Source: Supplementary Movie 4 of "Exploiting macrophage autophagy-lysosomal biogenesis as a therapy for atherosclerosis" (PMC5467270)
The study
The authors examine autophagy in macrophages of mouse and human atherosclerotic plaques, and test what raising TFEB, a transcription factor for autophagy and lysosomal genes, does in mice and in cultured macrophages.

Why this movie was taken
It is one of a set comparing control and TFEB-overexpressing macrophages, with and without a lysosomal inhibitor. Shown are cultured thioglycollate-elicited mouse peritoneal macrophages carrying both the TFEB transgene and GFP-LC3 (green). LC3 is an autophagosome coat protein, used here as an autophagy marker. The cells are in 200 nM bafilomycin, which blocks lysosomal degradation of autophagosomes. Methods say drugs were added after the first image. Single panel, live confocal imaging at 37 °C and 5% CO2, one image every 30 s for about 20 min (40 frames). No clock, label or scale bar is visible in the two frames checked; pixel size is not given. The matching control movie is separate.

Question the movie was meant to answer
Does the amount or distribution of GFP-LC3 signal in these cells change during bafilomycin incubation, and if so, how and when?

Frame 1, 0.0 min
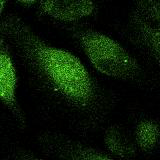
These macrophages are holding nearly all their LC3 in the soluble, unassembled pool, so few autophagosomes are marked at the start. GFP-LC3 spreads smoothly through each oval cell body and fades into thin flanks. Only isolated puncta stand out: one clear spot in the cell beside the central one, a possible one in the bright cell at the edge of the field, and a faint speck at the central cell's margin. The brightest ovals may include the nucleus, where free GFP-LC3 is known to gather, but without a nuclear marker I can't separate the two. Brightness differs severalfold between cells, probably reflecting reporter expression and focal depth more than autophagy.

In other cells, LC3 is conjugated to phosphatidylethanolamine on growing autophagosome membranes, turning diffuse signal into puncta. Fusion with acidic lysosomes then quenches and degrades the LC3 inside. TFEB raises the supply of both autophagy and lysosomal components. Sparse puncta could therefore mean slow formation or fast clearance, and one image cannot tell which. Bafilomycin blocks the V-ATPase that acidifies lysosomes, so autophagosomes that keep forming should accumulate. This image should precede the drug, making it the baseline: if TFEB drives high flux, puncta should multiply over the coming minutes.

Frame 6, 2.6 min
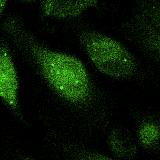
The macrophages are beginning to gather LC3 into more visible puncta, a small early shift in the direction expected if autophagosomes keep forming while their clearance is blocked. The central cell now has about three distinct puncta, two of them reappearing at similar places in successive images, so they are not noise. The bright edge cell has one near each end. The neighbour's single punctum stays bright and nearly still. The central cell's margin speck seems to be a mobile vesicle: a spot there moves inward and brightens, if it is the same one. Another at that cell's lower pole appears for about a minute, then is lost.

The diffuse pool shows no obvious loss, so little of the LC3 has been recruited. Autophagosomes typically take several minutes to form, so some of these were probably already growing before the drug acted. GFP regaining brightness as lysosomal pH rises is another possibility. Slight shifts in cell outlines mean vesicles entering the focal plane could also contribute.

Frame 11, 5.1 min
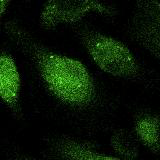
The macrophages are turning over which puncta are visible more than accumulating them, so the early rise I described has not clearly continued. In the central cell, the margin punctum fades over about a minute and is lost, while a new one appears at the cell's upper shoulder by 4.1 min and persists; another along that edge lasts only two images. The inner punctum stays, though dimmer. The neighbour gains most: a punctum toward its opposite pole strengthens, while its original spot almost vanishes at 4.1 min and is back near the cell margin by 4.6 min.  The edge cell loses its upper punctum but keeps signal near its lower pole.

The neighbour's half-minute loss and return is too brief for degradation, so it more likely reflects a vesicle leaving and re-entering the optical section. Other losses could be the same, or fusion with lysosomes still acidic before bafilomycin takes full effect. Changing outlines, with the edge cell's tapered end becoming rounder, favour cell movement or focal drift as a contributor. The central cell's bright oval now stands out from a dimmer shoulder holding the new punctum, which fits a nucleus rich in free GFP-LC3 beside cytoplasm. The diffuse pool remains large.

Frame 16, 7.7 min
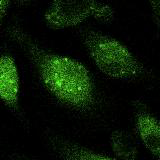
The macrophages are now adding LC3 structures faster than they lose them, so the turnover at 5.1 min is giving way to net accumulation, clearest in the central cell, where the signal held in puncta roughly doubles. Its shoulder punctum is lost by 6.7 min, but another along the upper edge persists from 5.6 min, one at the opposite margin recurs and the inner punctum endures. A blurred patch brightens from 5.6 min into its largest LC3 body. Its size suggests clustered or fusing autophagosomes, or autolysosomes whose GFP is no longer quenched; these frames can't tell which. Continued formation with blocked clearance fits, though focal shifts may contribute.

The neighbour's first spot dims and broadens along its margin, its opposite-pole patch remains, and new puncta appear at the pole facing the small round cell, whereas the edge cell shows no clear gain. Puncta across the central bright oval weaken my nuclear reading, unless they lie above or below a nucleus. That small cell elongates and opens a round, LC3-poor hollow, perhaps a vacuole or its nucleus entering focus; free GFP-LC3 is usually enriched about 1.8-fold in nuclei [PMC2843706], which favours a vacuole. The diffuse pool remains large.

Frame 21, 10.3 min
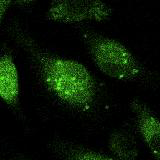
The macrophages are still accumulating LC3 structures, and the proportional gain is now strongest in the neighbour, where the signal held in puncta about doubles. The patch at its opposite pole fades by 8.7 min. Meanwhile the margin where its first spot sat carries two puncta, perhaps that vesicle and a newcomer, and two more at the pole facing the small cell sharpen and persist from about 8.7 min. They lie around a smooth oval rather than across it, which supports the nuclear reading in this cell, with autophagosomes in the surrounding cytoplasm.

The central cell loses its upper-edge punctum but keeps its largest LC3 body, which looks more broken up by 10.3 min, as a cluster of vesicles rather than one fused compartment might. A punctum appears at its lower pole at 8.7 min and strengthens. Autophagosome formation outpacing blocked degradation still fits.

However, faint spots also emerge beyond the bright cell bodies from 9.2 min, including the thin process at the neighbour's opposite pole by 10.3 min. Their near-simultaneous appearance could mean focus is shifting, so some gains may not be new vesicles. The edge cell shows no clear increase, while the small cell, now tapered, shows a first bright spot in its tail.

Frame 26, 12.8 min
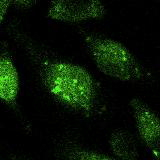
The central macrophage is now concentrating LC3 into large bodies faster than it loses them, its strongest accumulation so far. The cluster on one side of the cell resolves into two bodies by 12.3 min, and the lower becomes the brightest structure in the cell. This supports my reading of many vesicles rather than one fused compartment. A new upper-edge punctum persists from 11.3 min, and puncta on the opposite side sharpen by 12.3 min. In starved cells, autophagosomes form throughout the cytosol and then move toward the microtubule-organising centre, where they meet lysosomes [reviewed in PMC8732932], so stalled clearance could crowd them there, though I see no clear inward tracks.

The response is uneven. The neighbour keeps its outer-margin pair, but the spots at its pole facing the tapered cell fade and it loses puncta signal overall. The tapered cell, the same small cell that opened the hollow, gains two puncta and its tail spot enlarges. The edge cell again shows no clear gain. The central cell's lower-pole spot also dims, so focus may contribute, but the tail spot's brightening argues against focus alone. Diffuse LC3 remains abundant.

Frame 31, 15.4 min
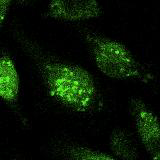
The central macrophage now has LC3 structures across most of one side of its body, so accumulation has spread from a few large bodies to a dense field of vesicles. The brightest body loses its dominance from 13.3 min as smaller puncta fill in around it, and a cluster at the lower pole builds from about 14.4 min and is strong by 15.4 min. Continued formation without clearance fits, though existing vesicles dispersing or regaining GFP brightness could add to the count.

The shoulder facing the neighbour stays smooth and nearly free of puncta, so it is another candidate for the nucleus, although it is dimmer than the vesicle-filled side and free GFP-LC3 is usually enriched in nuclei [PMC2843706]. It dimmed by roughly 15 to 20% before about 10 min and has since held level while the puncta multiplied, so I see no sign that soluble LC3 is being drained from it.

The edge cell finally gains puncta, weakening my view of it as a non-responder. The tapered cell's upper spot enlarges while its tail spot fades near the field's edge. The neighbour recovers some puncta, and from 13.3 min a bright one sits over its smooth oval, so that oval is a less secure nucleus than I thought.

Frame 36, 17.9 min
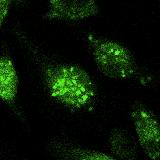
The central macrophage is now packing its LC3 vesicles together more than adding to them, as expected if autophagosomes crowd together when they cannot be cleared. Its dense field persists, but from 17.4 min many puncta run into broader patches, and the spot at its margin joins the main cluster by 17.9 min. The cell body also occupies less of the optical section, which would crowd vesicles further. Tethering, fusion or simple overlap could each do this at this resolution. Two upper-edge puncta persist from 16.9 min, while the shoulder facing the neighbour stays largely smooth, still a possible nucleus. Its soluble LC3 holds level.

The neighbour is gaining again, now faster than the central cell: its brightest punctum enlarges beside a sharpening companion, puncta return at its pole facing the tapered cell, and a spot strengthens at the tip of its thin process from 16.9 min. The process spot suggests that vesicles also collect in the periphery, though their origin is unclear.

The edge cell gives back part of its 15.4 min gain but stays more punctate than at the start, with a persistent spot near its upper end and a bright patch in its middle. The tapered cell keeps its upper body. These differences could reflect autophagic activity, reporter level or optical section.

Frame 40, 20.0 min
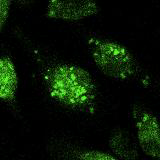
The macrophages end the recording with LC3 still accumulating in the neighbour, while the central cell, which holds the most, is close to a plateau. The central cell keeps its dense vesicle field, while a margin punctum persists from 18.5 min and a smaller one joins it by 19.5 min. Faint spots also brighten in the thin process beyond from about 18.5 min, so LC3 vesicles are not confined to the main cluster. The broad patches I noted at 17.9 min keep separating and regrouping, which favours crowding or overlap over stable fusion. The shoulder facing the neighbour stays dim and smooth, still a possible nucleus.

The neighbour's main body enlarges among several companions by 20.0 min. In the tapered cell a second body, faint beside its upper one at 17.9 min, becomes clearer. The edge cell remains mostly diffuse but keeps its modest gain.

Over 20 minutes, the signal held in puncta rises about eightfold in the central cell, tenfold from a low start in the neighbour and less than twofold in the edge cell. Soluble LC3 stays nearly level. This is consistent with continued autophagosome formation under blocked clearance. Recovered GFP brightness and focus could contribute, and attributing the rise to bafilomycin or TFEB requires the matched controls.

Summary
These macrophages gather GFP-LC3 into many vesicle-like structures during bafilomycin incubation. From other work, LC3 is lipidated onto forming autophagosomes and lost after fusion with acidic lysosomes. Bafilomycin blocks acidification and, at least in fly and mammalian cells, fusion itself [PMC4428688], so vesicles that keep forming should pile up.

At 0.0 min LC3 is almost all diffuse, with a few puncta. To about 5 min, puncta appear and vanish with little clear net gain. Between 5.6 and 10.3 min the central cell builds LC3 clusters on one side, while its neighbour gains several peripheral puncta. The central cell gains fastest from about 10 to 16 min, filling with a dense vesicle field, then crowds it and nears a plateau. The neighbour loses ground to 12.8 min and recovers, gaining fastest after 17 min. The tapered cell gains fewer, enlarging bodies; the bright edge cell gains modestly and stays mostly diffuse. Continued formation with blocked clearance explains this best. GFP regaining brightness in less acidic lysosomes, and focal change, may contribute.

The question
Yes: GFP-LC3 becomes strongly punctate, and the movie answers the distribution part clearly. Compare 0.0 and 5.1 min, mostly diffuse, with 10.3 min, clustered, and 15.4 and 20.0 min, densely vesicular in the central cell. There, signal held in puncta rises about eightfold, some three quarters of it after 7.7 min. Dim haze around the cells had mostly gone by then, so focal change alone is an unlikely cause.

The amount part is answered only partly. Total GFP in the central cell's section does not rise; it falls about 13% as the section shrinks, and soluble signal stays nearly level. One section misses vesicles above and below. Matched movies support a drug effect: cells without the transgene also fill with puncta in bafilomycin, while both cell types in plain medium show smaller late rises. The TFEB cells in bafilomycin end with the largest punctate share, but one field per condition cannot establish a TFEB effect.

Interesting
1. Neighbouring macrophages respond unequally: puncta signal rises less than twofold in the bright edge cell but eightfold or more in the central cell and its neighbour. Autophagic flux, TFEB level or drug response may vary, though focal plane could mislead and the edge cell is only partly in view. I am fairly sure of the difference, not its cause. Test with z-stacks, TFEB staining of the same cells and a pH reporter.

2. The central cell's vesicles gather on one side, away from a smooth shoulder that may be the nucleus. That shoulder dims roughly 15 to 20% before 10 min, then holds level through the main rise, so little soluble LC3 seems to be drained from it. Vesicles may cluster near the microtubule-organising centre. Confidence is moderate for clustering, low for the nucleus, since free GFP-LC3 is usually nuclear-enriched [PMC2843706]. Test with nuclear and centrosome markers, nocodazole and volumetric quantification.

3. LC3 puncta also appear in thin processes, at the neighbour's tip from 10.3 min and again after 16.9 min. They could be locally formed or transported autophagosomes. LC3 conjugated to endolysosomes is less likely, because bafilomycin inhibits V-ATPase recruitment of ATG16L1 [PMC11361636]. Confidence in the origin is low. Test with early autophagosome (WIPI2) and LAMP1 markers, faster imaging and ATG13 or FIP200 loss.

